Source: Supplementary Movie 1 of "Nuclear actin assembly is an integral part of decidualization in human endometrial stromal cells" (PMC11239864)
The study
The authors culture primary stromal cells from human endometrium and treat them with dibutyryl-cAMP, which drives decidualization, the differentiation that prepares the endometrium for pregnancy. They ask how actin inside the nucleus behaves during this process and whether it matters for it.

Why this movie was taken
It is part of the basic live-imaging description of cAMP-treated cells. The cells stably express nuclear actin chromobody-GFP (nAC-GFP, green), a probe that reports actin in the nucleus; no other marker is shown. It is a single confocal view (LSM800). Imaging starts 57 h after cAMP was added, with one image every 10 min for 730 min (74 frames, about 12 h). No clock is printed. Whether each frame is a single plane or a projection is not stated. Scale bar 20 µm.

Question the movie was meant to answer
Does the distribution of the nuclear actin probe change over time in cells exposed to the decidualization stimulus, and if so, how and how quickly?

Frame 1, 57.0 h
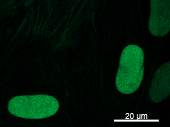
These are primary endometrial stromal cells, fibroblast-like cells that cAMP signalling, largely through PKA, reprograms into secretory decidual cells over several days. Their nuclei hold actin as well as the cytoplasm: in other cells, importin-9 carries monomers in (the usual view that cofilin helps is now disputed [PMC12860355]), exportin-6 carries profilin-bound monomers out, and formins and other factors can assemble them into filaments. That balance is known to influence MRTF-A/SRF transcription, RNA polymerase II and chromatin organization. The chromobody is a small nanobody fused to GFP and targeted to the nucleus; it binds both monomeric and filamentous actin [PMC6675784], so filament assembly should gather it into threads or patches, whereas monomers, very short oligomers and unbound probe all give an even glow.

At 57 h of cAMP, the nuclear actin pool shows no resolvable filaments. The probe fills all four nuclei almost evenly, with only fine grain that is probably mostly noise, and a faint transverse groove in one elongated nucleus looks like an envelope fold. The nuclei differ two- to three-fold in brightness, probably through probe expression or focal height. Faint parallel stress fibres in a neighbouring cell's cytoplasm show that some probe lies outside nuclei and can mark filaments, making the absence of nuclear ones meaningful. The question is whether this diffuse state persists.

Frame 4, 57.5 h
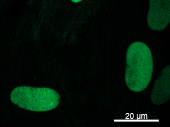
The nuclear actin pool stays mostly diffuse, with no threads in any nucleus, but the probe is becoming slightly uneven in the two brightest nuclei. In the lower nucleus, one end dims and a tiny bright point appears near the other, in about the same place at 57.3 and 57.5 h. It could be a first small actin cluster, but a probe aggregate or a focus change would look similar, so I would not yet call it assembly. The dim patches may be nucleoli, dense chromatin or envelope indentations that exclude probe.

The nuclei themselves are being moved and reshaped. The upright one shifts about 4 µm and loses its transverse groove, which supports a transient envelope fold. The lower one moves almost as far in a different direction and tilts, so this is not simply stage drift; cytoskeletal forces or cell migration probably drive it. The cytoplasmic stress fibres look fainter, but their visibility varies between frames, so this need not mean disassembly. The tip of a fifth nucleus has entered at the upper edge, brighter than any other in view.

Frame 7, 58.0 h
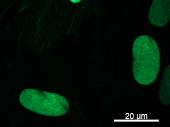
The upright nucleus may be starting to assemble actin. A bright point appears in its upper third at 57.8 h, and by 58.0 h a short oblique thread about 2 µm long lies in roughly the same place within the nucleus. Filament growth or bundling from a small seed would look like this, but so would an existing filament tilting into focus, and the thread is seen only once. Most of the probe remains diffuse, so any assembly uses a small part of the pool. In the lower nucleus, the earlier point persists until 57.8 h and then fades, making random noise unlikely, though it never lengthens.

The lower nucleus also develops a sharp oblique groove near one end by 57.7 h, which shrinks to a notch by 58.0 h as another indentation appears along its upper side. Envelope folding, probably from cytoskeletal pressure as the nucleus moves about 4 µm, explains these better than nucleoli. The neighbour's stress fibres are clear again, arguing against their earlier disassembly.

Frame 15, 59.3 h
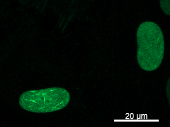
The lower nucleus is now assembling actin into filaments or bundles. Its probe turns grainy by 58.5-58.7 h, short threads appear at 58.8-59.0 h, and by 59.3 h threads about 2-5 µm long, most still separate, are scattered through the nucleus, including a straight one about 3 µm long near the centre. Resolvable assembly thus takes roughly half an hour. The gradual build-up within a steady outline makes refocusing alone an unlikely cause. The glow between threads dims by about a tenth, but the thread-free upright nucleus dims slightly more, so this does not yet show probe moving onto filaments. Nucleation by formins from the monomer pool, followed by bundling, is a plausible mechanism; the movie cannot identify the factor.

The upright nucleus, under the same cAMP exposure, stays largely diffuse: its 58.0 h thread does not persist, so it was at most transient, not the start of sustained assembly. The switch therefore looks cell-autonomous in timing. The dimmer nuclei beside it also stay even. The fifth nucleus, the brightest, turns patchy from about 58.3 h; it may have begun assembly earlier than the lower one, but only its tip shows. The lower nucleus's deep upper indentation relaxes to a shallow concavity as threads form, but this does not show that either causes the other.

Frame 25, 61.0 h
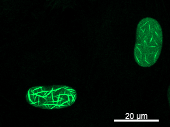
The lower nucleus consolidates its filaments into a thick, connected network, and the upright nucleus now begins assembly too. In the lower one, separate threads multiply by 59.7-59.8 h, then brighten, lengthen and meet at junctions, some spanning about 5-9 µm by 61.0 h. Several struts, including one across an end, stay recognizable for about an hour while the nucleus tilts, so these are stable bundles carried with it. The darkest gaps between threads lose about a fifth of their glow as the threads brighten, while the upright nucleus imaged alongside does not dim. Bleaching cannot explain that difference: probe is moving onto polymer. Continued polymerization plus crosslinking or bundling is likely, by factors not seen here.

The upright nucleus shows one faint oblique thread about 3 µm long near its upper end at 59.5-59.7 h, a few more from 60.2-60.5 h, and many straight, separate ones about 2-4 µm long by 61.0 h, over a still-bright diffuse pool. It repeats the lower nucleus's early stage roughly 1.5 h later, suggesting a shared response with cell-specific timing. Without an untreated control, imaging stress or filament stabilization by the probe cannot be excluded.

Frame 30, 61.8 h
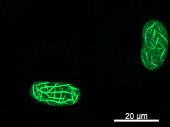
The lower nucleus is now rearranging its actin network more than enlarging it. The irregular mesh of 61.0 h becomes a lattice. A long bundle joins up along its upper side by 61.3 h, and another extends through the middle from 61.5 h, each about 11-13 µm long by 61.8 h and crossed by shorter struts. Short bundles probably merge end to end and are crosslinked, and the elongated envelope may favour alignment with the long axis. The nucleus tilts between 61.2 and 61.3 h, so part of this may be another layer coming into focus, but the curved end strut and central cross-strut persist.

The upright nucleus continues assembly: its threads brighten and lengthen, the longest to about 6-7 µm, some meeting at angles, while its diffuse pool dims. It follows the lower nucleus's course but retains more diffuse probe. Net growth of a few µm in 50 min is far slower than free filament elongation, so monomer supply, turnover or bundling probably limits it. Serum- and calcium-induced nuclear filaments in NIH3T3 fibroblasts, by contrast, form within seconds and last only one to two minutes [PMC6872576].

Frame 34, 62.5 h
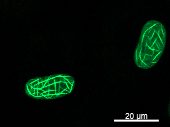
The upright nucleus now reaches the joining stage the lower one passed earlier. Separate threads along one side, still interrupted at 62.0 h, line up into a nearly continuous curved bundle close to the envelope by 62.5 h, about 15-20 µm long. Such a jump in length is more easily explained by short bundles merging end to end than by growth from one tip. However, the nucleus tilts and a shallow indentation on that side smooths out by 62.5 h, so some of the bundle may simply have come into view. Its interior keeps shorter, angled threads and a bright diffuse pool.

The lower nucleus mostly maintains its lattice. While it moves about 4 µm and tilts, its end strut, cross-struts and long bundles keep their neighbours, but the long bundles bow as the nucleus's outline curves. That suggests a crosslinked network, carried and bent with the nucleus, rather than one rebuilt every few minutes. Whether it stiffens the nucleus cannot be judged here.

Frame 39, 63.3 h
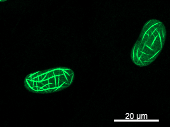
The lower nucleus has settled into maintaining its actin lattice, with only local remodelling. Its paired central cross-struts and long bundles remain recognizable for 50 min while the nucleus moves about 3 µm and tilts back and forth, strengthening the case for stable, crosslinked bundles. The lower long bundle becomes smoother and more continuous by 63.3 h, and the strut at one end thins. Merging and slow exchange between bundles could do this, as could small changes in focal height.

The upright nucleus also keeps many threads but still trails, with a bright diffuse pool. Its interior zigzag simplifies, while two threads along one side lengthen until they nearly meet at an angle. On the opposite side a waist deepens from 63.2 h, and the curved bundle now looks interrupted there. The envelope's bending may have broken it or pushed part out of focus; equally, the single 15-20 µm bundle I described at 62.5 h may have been several overlapping ones.

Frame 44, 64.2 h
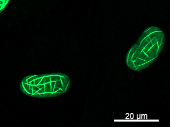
The lower nucleus keeps its actin lattice and remodels only single bundles. Its end strut and long bundles persist for another 50 min, now about 2.5 h in several cases, while the nucleus drifts about 3 µm and levels out. A cross-strut sharpens beside the central pair by 63.5 h and stays. From about 63.8 h the middle long bundle shortens by roughly 2 µm at one end, finishing near a cross-strut. Slow depolymerization or rearrangement of that end is likely, though tilting out of focus could contribute.

The upright nucleus still retains much diffuse probe. One side thread becomes a straighter, more continuous bundle about 9 µm long, probably by joining. Its waist sharpens into a notch, and the bundles stay separate on either side of it, which weakens my 62.5 h reading of one continuous bundle.

Another nucleus entering the upper corner shows bright probe around dark gaps: possibly a dense actin network, or probe excluded from nucleoli. Too little is visible to decide.

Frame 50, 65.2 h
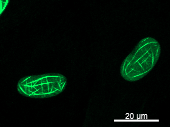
The upright nucleus is now organizing its actin into long bundles that follow the envelope, while keeping an angular set inside. Bundles on either side of the notch, separate at 64.2 h, line up from 64.3 h, and by 65.2 h trace a nearly continuous path past the waist and hook around the lower end. The alignment begins while the notch is still deepening, to about 1.6 µm at 64.7 h; only then does it relax, as the nucleus moves about 5 µm. End-to-end joining is therefore plausible, though the later flattening may have brought more of the path into one focal plane. On the opposite side two bundles now meet in a smooth curve. A short link at the lower end disappears by 64.7 h, so bundles are also lost or moved, yet the central L-shaped pair persists throughout. The brightest bundles end dimmer than they began, by loss of polymer or a small focus change.

The lower nucleus maintains its lattice: the middle bundle shortens no further, while threads at one end rearrange into a small triangular mesh from 64.8 h.

In the nucleus at the corner, straight bright struts now separate the dark gaps, favouring a dense actin network over probe excluded from nucleoli.

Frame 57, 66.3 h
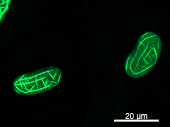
The upright nucleus is still joining its actin into longer bundles. The hook around its lower end, separated by a gap from the bundle on the far side at 65.2 h, meets it by 66.3 h in a continuous U. The central bundle also reaches about 11 µm, probably by aligning with a short thread near that end. Most of this appears after 66.0 h, as the nucleus turns upright and its waist deepens again. All its bundles brighten by about a quarter in those 20 min, with a smaller rise in the diffuse glow, so a shift in focus has probably helped reveal the U. The inner of two parallel bundles passing the waist now bends with the envelope and stays nearly continuous, so bending need not break a bundle; the outer one still stops at the waist.

The lower nucleus keeps its long bundles and central cross-struts while tilting and moving about 3 µm, but remodels its ends. Closely spaced rungs become clear between two long bundles at one end by 66.0 h, suggesting local crosslinking. At the other, the triangular mesh opens into a V beside a separate end strut.

The corner nucleus shows more crossing struts, making a dense actin network the likely reading; all three nuclei in view therefore contain filaments.

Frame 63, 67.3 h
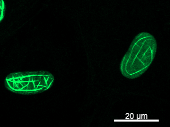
Both nuclei are now mainly maintaining their actin bundles while simplifying or rearranging the shorter links between them. In the upright nucleus, the U-shaped bundle reported at 66.3 h persists for an hour as the waist relaxes and the nucleus moves about 2 µm, so a brief focus effect is a less likely explanation for its continuity. The central bundle stays about 11 µm long and straightens, the angular pair beside it remains, and several short interior threads fade. Loss or incorporation of short filaments would fit, as would small focus changes, since the long bundles dim too. Considerable diffuse probe is still present.

The lower nucleus keeps its long bundles while moving about 4 µm and levelling out. The V at one end narrows toward a Y by 66.8 h and persists, whereas the neighbouring V-shaped cross-link is displaced, and its thin arm separates from its thick one by 67.3 h. The rungs at the other end also lose their regular spacing. Crosslinks therefore seem to turn over or slide faster than the long bundles they join, though the tilt may exaggerate this. The corner nucleus is leaving the field.

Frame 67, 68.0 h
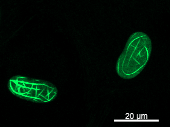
Both nuclei are keeping their long actin bundles while the shorter links change shape and partners. In the lower nucleus, the cross-link that came apart by 67.3 h does not visibly re-form over the next half hour. Its thin arm stays about 1 µm from its former partner and meets another oblique strut instead, making a differently placed V by 67.5 h. That fits exchange of partners, though a layer tilting in or out of focus could look the same. The neighbouring Y lasts until 67.8 h, then looks like an X by 68.0 h, as if two struts slid across each other or one extended past the junction. When the lower envelope dips inward at 67.8 h, the long bundle beside it bows, then straightens as the dip relaxes, consistent with flexible bundles mechanically coupled to the nucleus as it tilts and moves about 3 µm.

In the upright nucleus, the U-shaped bundle persists. From 67.7 h the inner arm of the angular pair curls into a small hook, perhaps from bending or attachment of a short filament, while a nearby cross-strut loses contact with the U by 68.0 h. The diffuse pool remains substantial.

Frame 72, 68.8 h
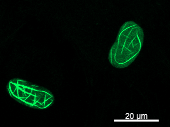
Both nuclei keep their long actin bundles while the short links between them continue to change partners. In the upright nucleus, the U-shaped bundle persists as the nucleus travels about 6 µm with little change in the depth of its waist. The bundle appears interrupted at the waist at 68.7 h but continuous again by 68.8 h, so it was more likely out of focus for one frame than broken. The small hook resolves from 68.2 h into a straight inner arm with short threads beside it. This favours a short filament crossing or attaching to the arm over the bending I suggested at 68.0 h. The nearby cross-strut approaches the U again by 68.7 h, so its loss of contact was not lasting.

The lower nucleus flexes: its upper side dips inward at 68.3-68.5 h, the long bundle beneath bowing with it, then partly recovers by 68.8 h. The X gives way to a V by 68.5 h, then to a triangular arrangement. By 68.8 h, curved central links look straighter and the middle bundle turns sharply into a cross-strut with a bright junction on the lower bundle. Sliding and re-crosslinking could do this, but the nucleus also tilts, so a different layer may be showing.

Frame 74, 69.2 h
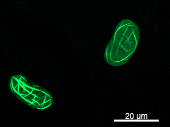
Both nuclei end the movie maintaining their assembled actin, with no sign of returning to the diffuse state. The lower nucleus bends again over 20 min, more deeply than at 68.3-68.5 h, its upper side about 1.7 µm concave by 69.2 h, and the long bundles curve with it without losing their main connections. The lattice is therefore compliant enough to deform repeatedly with the envelope, probably under cytoskeletal load. The bright junction on its lower bundle weakens and the central links become more angular, through remodelling or a shift in focus.

In the upright nucleus, the U-shaped and central bundles persist through a move of about 2 µm. The inner arm meets the neighbouring side bundle at a sharp apex by 69.0 h and stays joined, while a nearby cross-strut gains a short hooked end; short filaments are probably still linking.

Visible threads thus appeared within about half an hour in the lower nucleus, connected there over roughly two hours, and lasted about 9-10 h in both. Without an untreated control, this movie cannot attribute that to cAMP.

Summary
Actin inside endometrial stromal nuclei can switch from a dispersed pool, seen as diffuse probe, to lasting filaments or bundles. At 57.0 h of cAMP, the probe filled every visible nucleus almost evenly. The lower nucleus became grainy by 58.5-58.7 h, showed short threads at 58.8-59.0 h and many scattered ones by 59.3 h. By 61.0 h its threads had joined into a thick mesh while the glow between them dimmed, which the nucleus imaged beside it did not do, so probe was moving onto polymer.

The upright nucleus showed a first faint thread at 59.5-59.7 h, more from 60.2-60.5 h, and still held short, separate threads at 61.0 h. The lower mesh became a lattice by 61.8-63.3 h. The upright nucleus kept more diffuse probe and formed long bundles following its outline, including a U by 66.3 h. Thereafter long bundles mostly persisted while shorter links rearranged. Both nuclei kept their assemblies to 69.2 h, even while moving and bending. Nucleation followed by merging and crosslinking is the likely mechanism, but no factor was imaged.

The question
Yes: the probe redistributes from diffuse to filamentous. In the lower nucleus visible threads appear within about half an hour and connect over roughly two hours; the upright nucleus builds up over 1-2 h. Both then reorganize more slowly. Filaments last about 10 h in the lower nucleus and 9 h in the upright one, without returning to the diffuse state. The frames at 57.0, 59.3, 61.0, 63.3 and 69.2 h show this.

The movie answers the descriptive question clearly, but for only two nuclei followed throughout. Another entered at the corner with a likely dense network already formed, a bright one at the upper edge was patchy by 58.3 h, and two dim nuclei stayed diffuse for as long as they were in view. It answers the link to decidualization only partly, lacking an untreated control or differentiation marker. In fibroblasts, stable expression of this probe does not by itself induce nuclear filaments [PMC6675784]. In the companion movie after cAMP withdrawal, one nucleus loses its filaments over about 3.5 h while keeping its probe, so the probe need not lock them in place. Imaging stress remains untested.

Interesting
1. The two nuclei start about 1.5 h apart under shared treatment, and the brighter nuclei tend to assemble first or most. Each cell may have to cross its own threshold, perhaps set by differentiation state, nuclear actin supply or probe level. I am confident of the delay, not its cause. Pair imaging of many nuclei with a decidual reporter and probe-level measurements.

2. In the upright nucleus, many short threads at 61.0 h give way to fewer, longer bundles by 67.3 h, while the share of the nucleus covered by threads falls from about 57% at 63-64 h to about 47%. This suggests coarsening by merging, with some loss and with shorter links more changeable. Confidence is moderate, since tilt and focus can hide threads. Use fast z-stacks, photobleaching of marked bundles, and depletion of candidate crosslinkers.

3. Long bundles follow the outline, and the lower nucleus's bundles curve with it each time it bends, most deeply at 69.2 h. They may be coupled to the envelope or lamina, or simply confined. Bending together is clear; attachment is a guess. Image lamin A/C in three dimensions and measure nuclear stiffness with nucleus-targeted non-polymerizable actin.

